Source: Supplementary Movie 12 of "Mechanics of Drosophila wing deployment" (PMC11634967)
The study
The authors combine imaging, mechanical tests and modelling to study how the folded wings of a newly emerged adult Drosophila melanogaster change into flat blades. Most of the work uses wild-type Oregon-R flies.

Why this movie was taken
It films a Curly mutant fly, for comparison of wing curvature with other flies in the study. The title card calls it wing deployment in a Curly mutant from a top- and side-view. The images are greyscale bright-field, with no fluorescent marker. In the paper's general protocol, a fly is collected just after leaving the pupal case, briefly anaesthetised with CO2, and glued by the dorsal thorax to a thin fibre so that the wings are free to move; two cameras record it. Layout: top view on the left, side view on the right. The paper describes the ptilinum as a pouch on the fly's head. The printed timer is in mm:ss and reads 20:00 in the last frame; the frame interval is not stated. Scale bar 1 mm. The movie opens with a title card.

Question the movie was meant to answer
How do the shape and curvature of the wings of a Curly mutant change, if at all, over the recording?

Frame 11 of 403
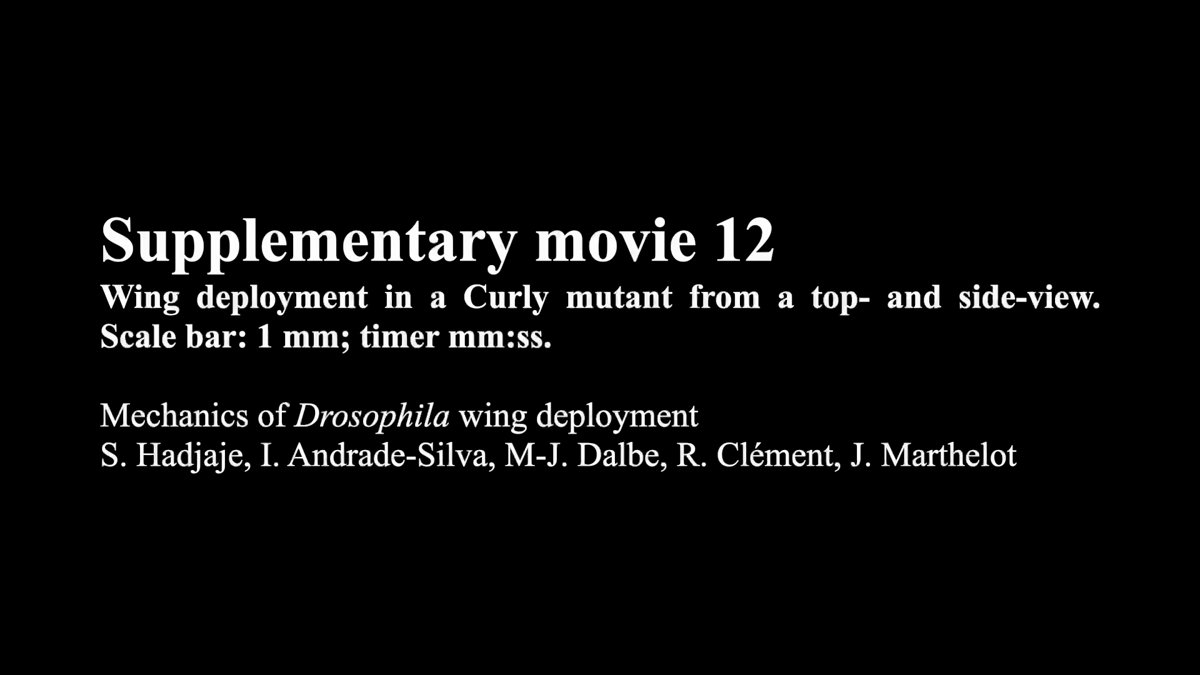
The system is the wing of a newly emerged fly, a flat sac made of two epithelial sheets, dorsal and ventral, each covered by thin cuticle and joined to the other, with veins running between them as channels for haemolymph. In wild-type flies the wing leaves the pupal case compactly folded. The fly then swallows air and contracts its abdominal muscles, raising haemolymph pressure, and this drives fluid into the wing and opens the folds. The hormone bursicon promotes expansion and later tanning; the epithelial cells are eventually cleared, and the two cuticles bond and stiffen into one blade. The ptilinum, a pouch on the head, bulges when internal pressure rises, so it may serve as a rough pressure indicator.

A flat blade requires the two surfaces to end up matched in area. In Curly mutants the adult wing bends upward. Other work maps Curly to the NADPH oxidase gene Duox, whose peroxide probably supports cuticle cross-linking, so the dorsal and ventral layers may expand, shrink or stiffen unequally. Two simultaneous views can show whether the curve appears during unfolding or after it.

This frame is only the title card, so the wings' starting state, folded or already open, cannot yet be judged.

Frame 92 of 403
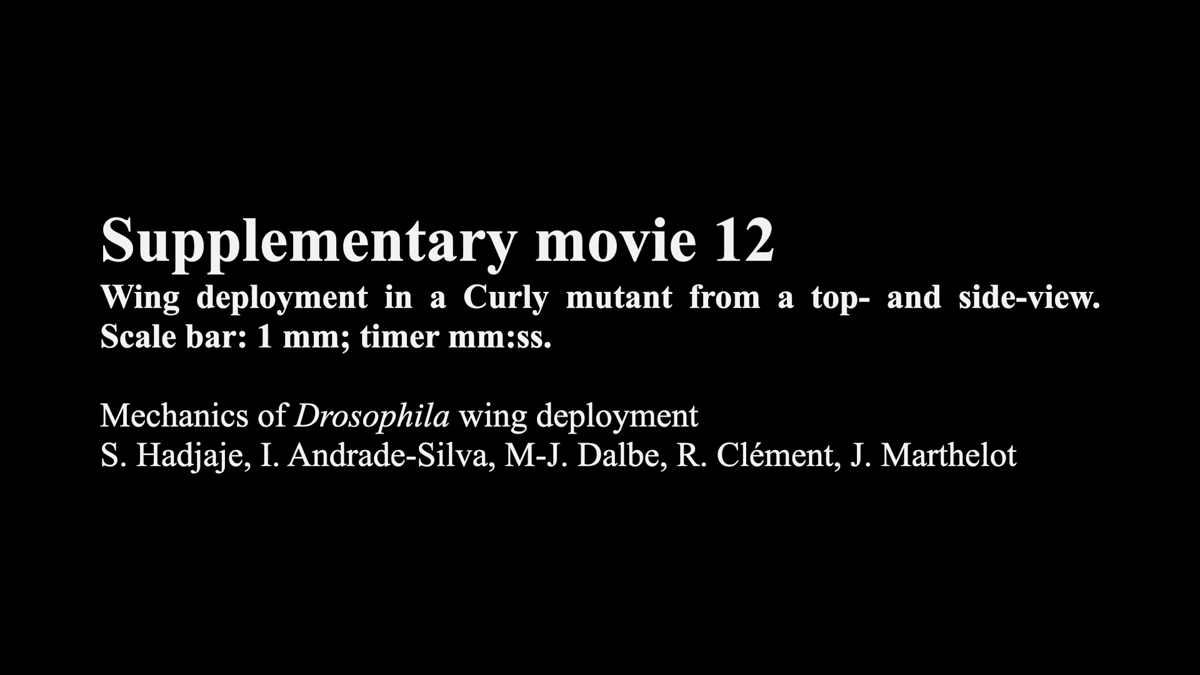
The fly has not yet appeared: the title card is still up, so this interval says nothing about the Curly wing's folding, pressure or curvature, and no biological time can be counted from it.

When the fly does appear, the timing of the bend should help separate two explanations. If the wing already curves while haemolymph is opening its folds, the dorsal and ventral sheets probably differ in area or stretchiness from the start. If it first opens flat and bends only afterwards, a later step is more likely, such as unequal shrinkage or stiffening of the two cuticles as fluid leaves and they bond. The side view matters most here, because a wing curling upward can look merely shortened from above.

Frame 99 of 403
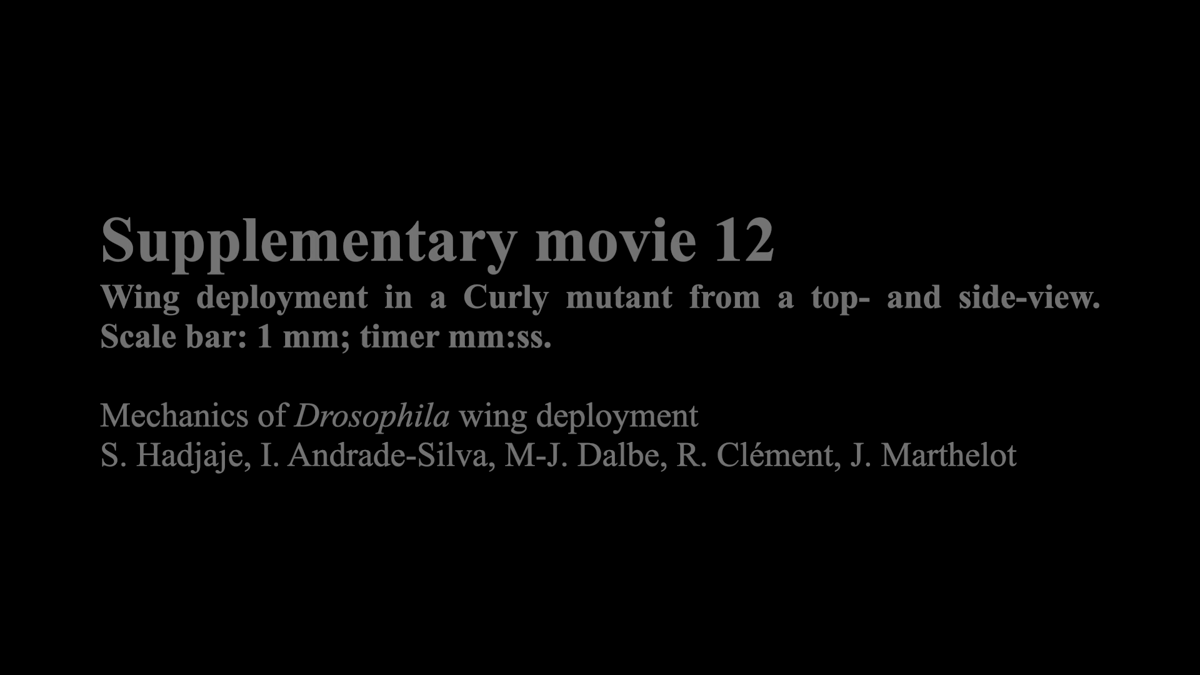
The fly is still out of view, since only the title card is fading, so this interval adds no evidence about the Curly wing's folding, internal pressure or curvature.

The first view of the fly will fix the starting point, and it needs care. Wings that are still compactly folded would place the recording before haemolymph pressure has opened them, so any later bend could be timed against unfolding. Wings already partly spread would mean that some expansion came before the recording, and a curve present then could not be dated. A folded wing can also look bent simply because its sheets are still creased, so only curvature that persists in the side view once the folds have gone would count as a probable mismatch between the dorsal and ventral layers.

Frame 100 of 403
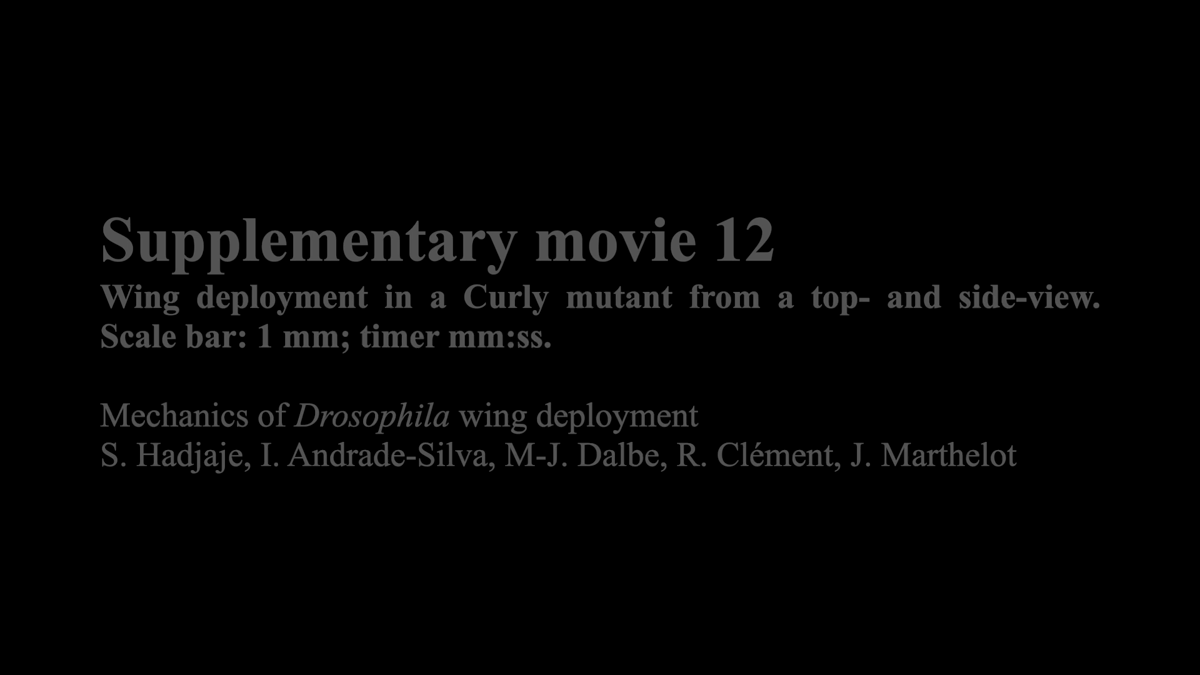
The fly is still not in view, because the title card is only fading further, so nothing can yet be said about the Curly wing's folding, internal pressure or curvature. The wing's starting state and the timing of any bend remain open.

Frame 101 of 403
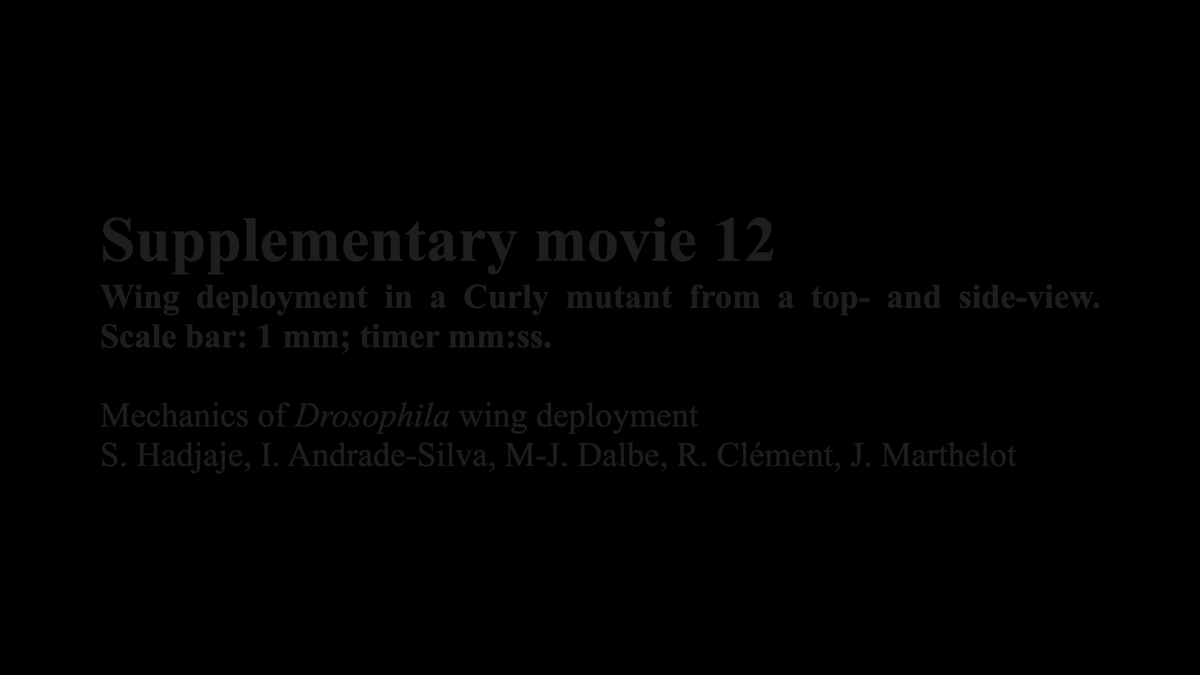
The fly has still not appeared, because the title card is only fading out, so this interval shows nothing of the Curly wing's folding, haemolymph pressure or curvature. The starting state of the wings and the timing of any bend remain open, and no biological time can be counted until the fly and its timer come into view.

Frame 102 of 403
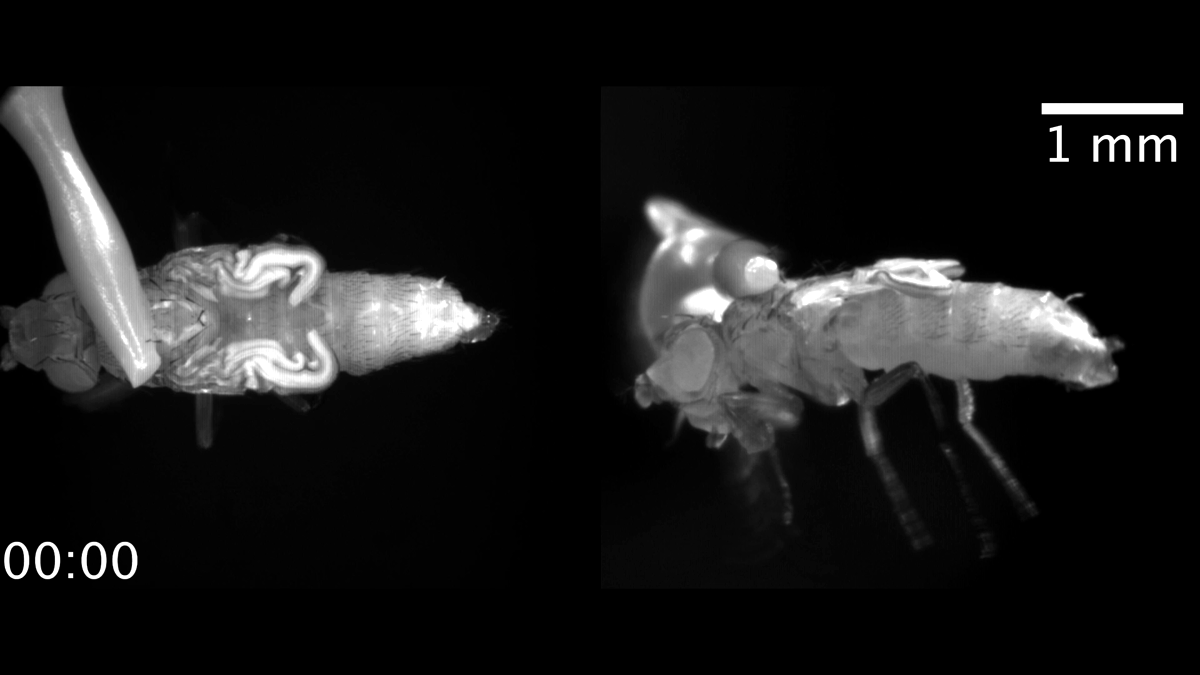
The Curly wings are still in their folded state when the timer reads 00:00, so the recording begins before haemolymph pressure has opened them and any later bend can be timed against unfolding. Each wing is a packet roughly 1 mm long over the thorax and front of the abdomen, whereas an adult blade is about twice that. The left and right wings carry nearly mirror-image folds, with finer crumpling near the hinge, broad meandering pleats further out and tips hooked toward the midline. That symmetry suggests folds set by growth inside the confined pupal wing sac rather than random damage, so Curly has probably not grossly disrupted packing; the study's wild-type fly starts from similar packets with hooked tips.

From the side, the packets lie low against the back with no obvious upward curl; the hooked tips are folds, not evidence of the mutant curvature. The abdomen is long and pale, consistent with a fly not yet tanned. The front of the head juts out between the eyes with a blunt edge, not a rounded dome, so the ptilinum is at most partly filled, although one frame cannot tell us the internal pressure.

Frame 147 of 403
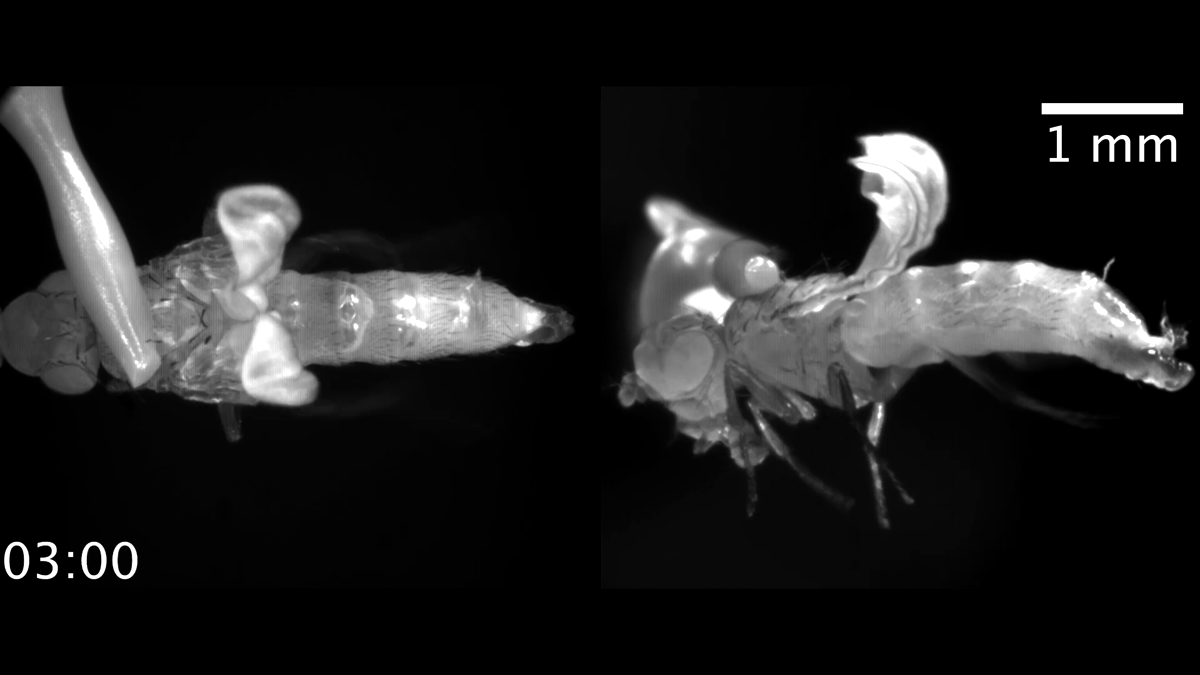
The Curly wings unfold abruptly once internal pressure has visibly built up, and they already bend upward while still pleated. Until 01:30 the packets barely change, but the fly is preparing: the ptilinum swells between the eyes, becoming a rounded dome by about 02:00 and fuller still by 03:00. The abdomen lengthens by about 0.2 mm by 01:30 and nearly half a millimetre by 02:20, as expected if its muscles are squeezing haemolymph forward. By 02:00 the hooked tips have opened toward the midline and meet there, and by 02:20 one tip rises in profile. Within the next 40 seconds both blades stand up from the back and arch toward the head, so they look short and flared from above. The two swellings make a pressure rise before and during opening likely, though pressure itself is not measured.

The concave side faces the head, so it is probably the dorsal surface, as expected if the ventral sheet expands further or the dorsal one resists stretching. In the study's wild-type fly, the unfolding wings arch the other way, down over the abdomen. This favours an early mismatch over a bend made only during later drying. Lengthwise pleats remain, however, and uneven unfolding could also arch a wing temporarily, so whether the curve persists is the test.

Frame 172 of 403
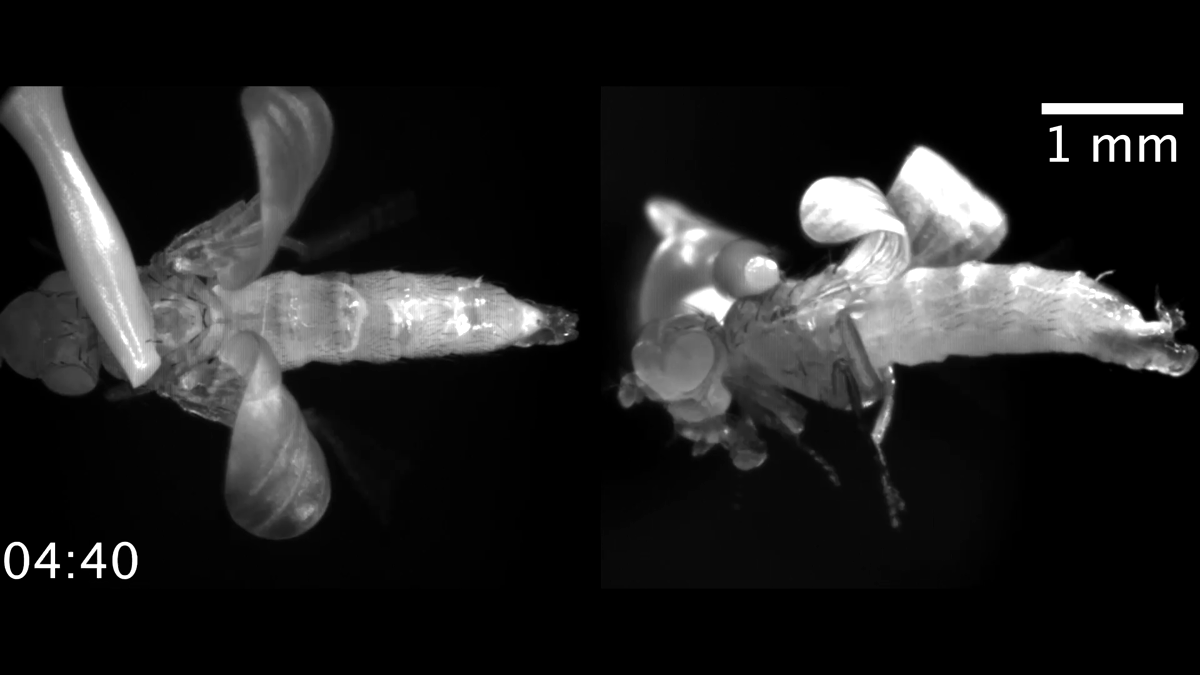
The Curly wings now open out most of their pleats but keep their upward curl, which fits a mismatch between the two sheets better than a passing effect of uneven unfolding. Most of the spreading is quick: between 03:00 and 03:30 the narrow pleated blades become broad paddles, probably as haemolymph pressure opens the remaining folds. The ptilinum stays a full dome and the abdomen stays at its longest throughout, which supports sustained pressure. By 04:40 the more fully visible wing spans about 1.4 mm from above, even though it is curled, and fine creases remain mainly toward the hinge.

The wings also change posture: the near wing swings back at 03:50 and is out again by 04:00, then both swing back along the abdomen by 04:20 and are out by 04:30, probably by movement at the hinge. Even when the basal part lies back, the outer blade rises away from the body, supporting the earlier guess that the dorsal surface is concave. The bend therefore precedes any final drying, although later bonding and stiffening could still flatten, fix or deepen it. The study's wild-type wings arch downward at the comparable stage and then flatten, so an upward arch is not simply a normal step of spreading.

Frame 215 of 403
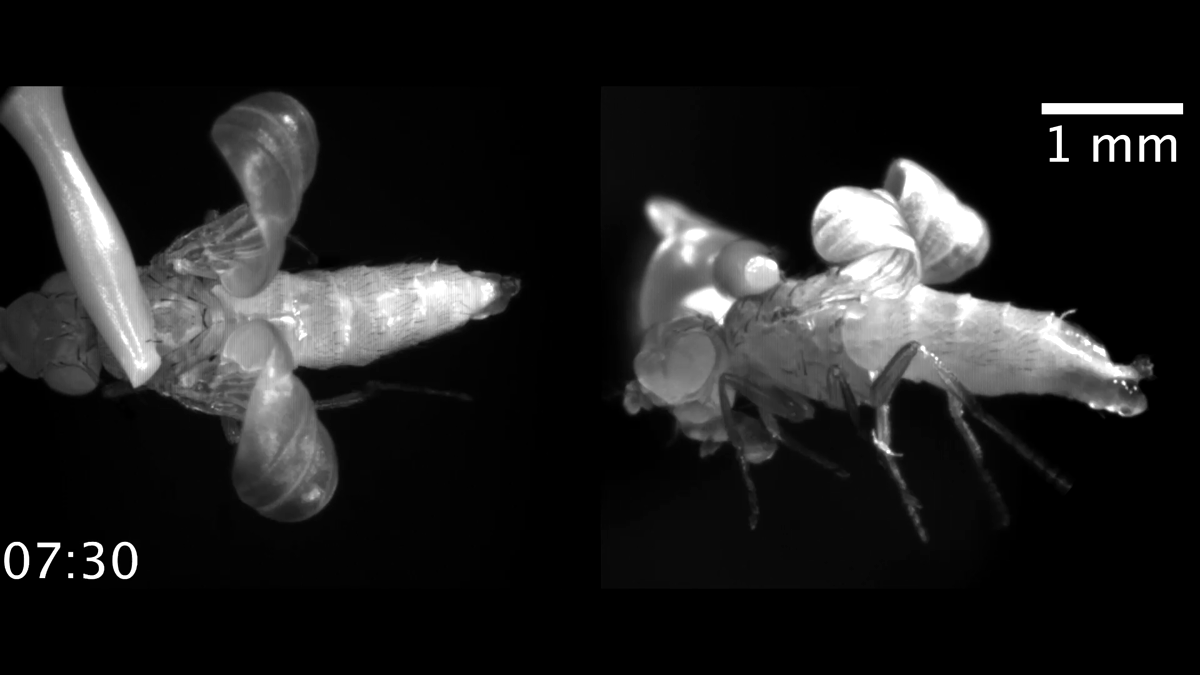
The Curly wings now hold their upward curl, and the far blade tightens it, although the rapid spreading is over, which weakens the idea that uneven unfolding was bending them briefly. By about 05:30 the outer part of the far blade rolls into a scoop with its hollow side exposed. The near blade changes less: seen from above, it draws in by only about 0.1 mm, mostly after 06:30 and with the small swing just before 07:30, so much of that is probably movement at the hinge. A dorsal sheet that stretches less than the ventral one would produce such a scoop.

The ptilinum remains a full dome until about 07:00 and only begins to shrink by 07:30, so internal pressure was probably still high while the far blade tightened, and draining of the wing is not needed to explain it. The abdomen shortens gradually from 04:50, by roughly a quarter of a millimetre by 07:00, partly reversing its earlier lengthening, then bends down and sideways. Its muscles may therefore be starting to ease before the ptilinum responds. The legs keep moving, so the fly remains active while its wings hold their form.

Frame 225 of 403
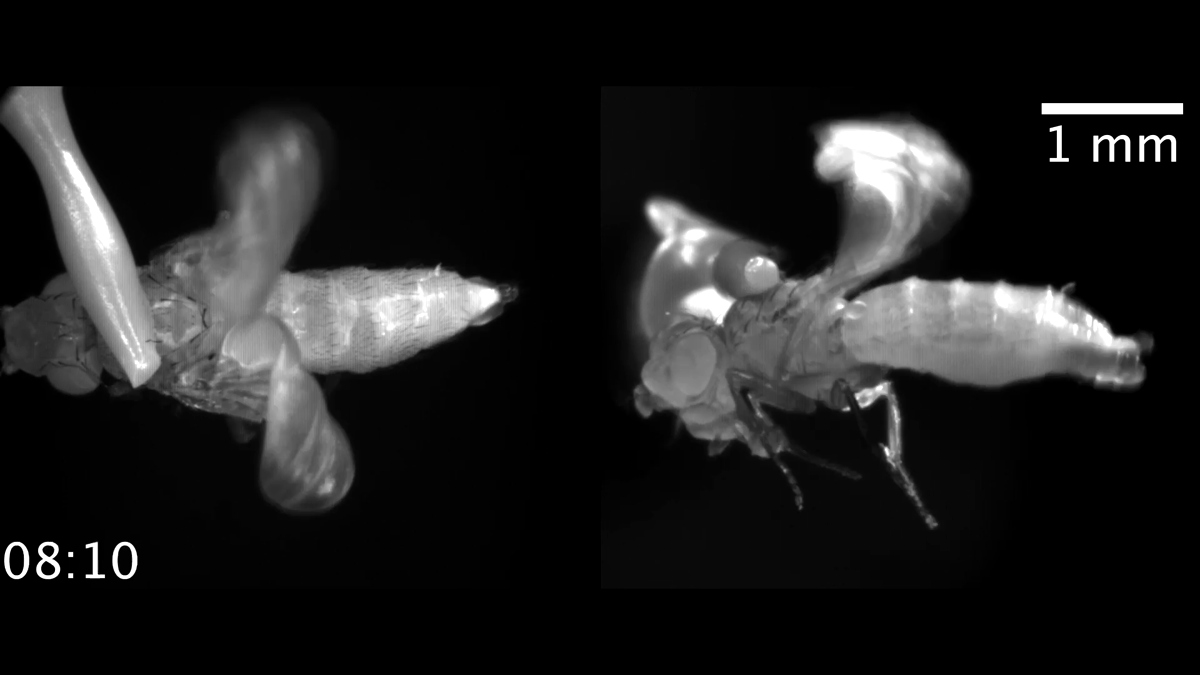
The fly is now moving its Curly wings at the hinge while each blade keeps its bend, and its ptilinum begins to deflate, so the curl is surviving what is probably the first fall in internal pressure. The near wing swings briefly at 07:50 and by 08:00 is back with almost the same rolled outline. At 08:10, from the side, both wings appear to stand upright, clearing the side of the thorax and abdomen, with their outer parts still arching toward the head; from above the near wing is still out, so the raise must be very brief. Thoracic muscles acting on the hinge probably drive these swings, because filling or draining a blade would be unlikely to reverse within seconds. The raised wings are blurred, so their altered outline cannot show whether the curl has deepened or relaxed.

The head's dome becomes visibly smaller and blunter at 07:50 and has not recovered by 08:10. In wild-type flies the study reports that ptilinum deflation accompanies a sudden pressure drop after deployment. The abdomen also rocks up at 07:40, down at 07:50 and level again, so its tilt is active posture and says little about pressure.

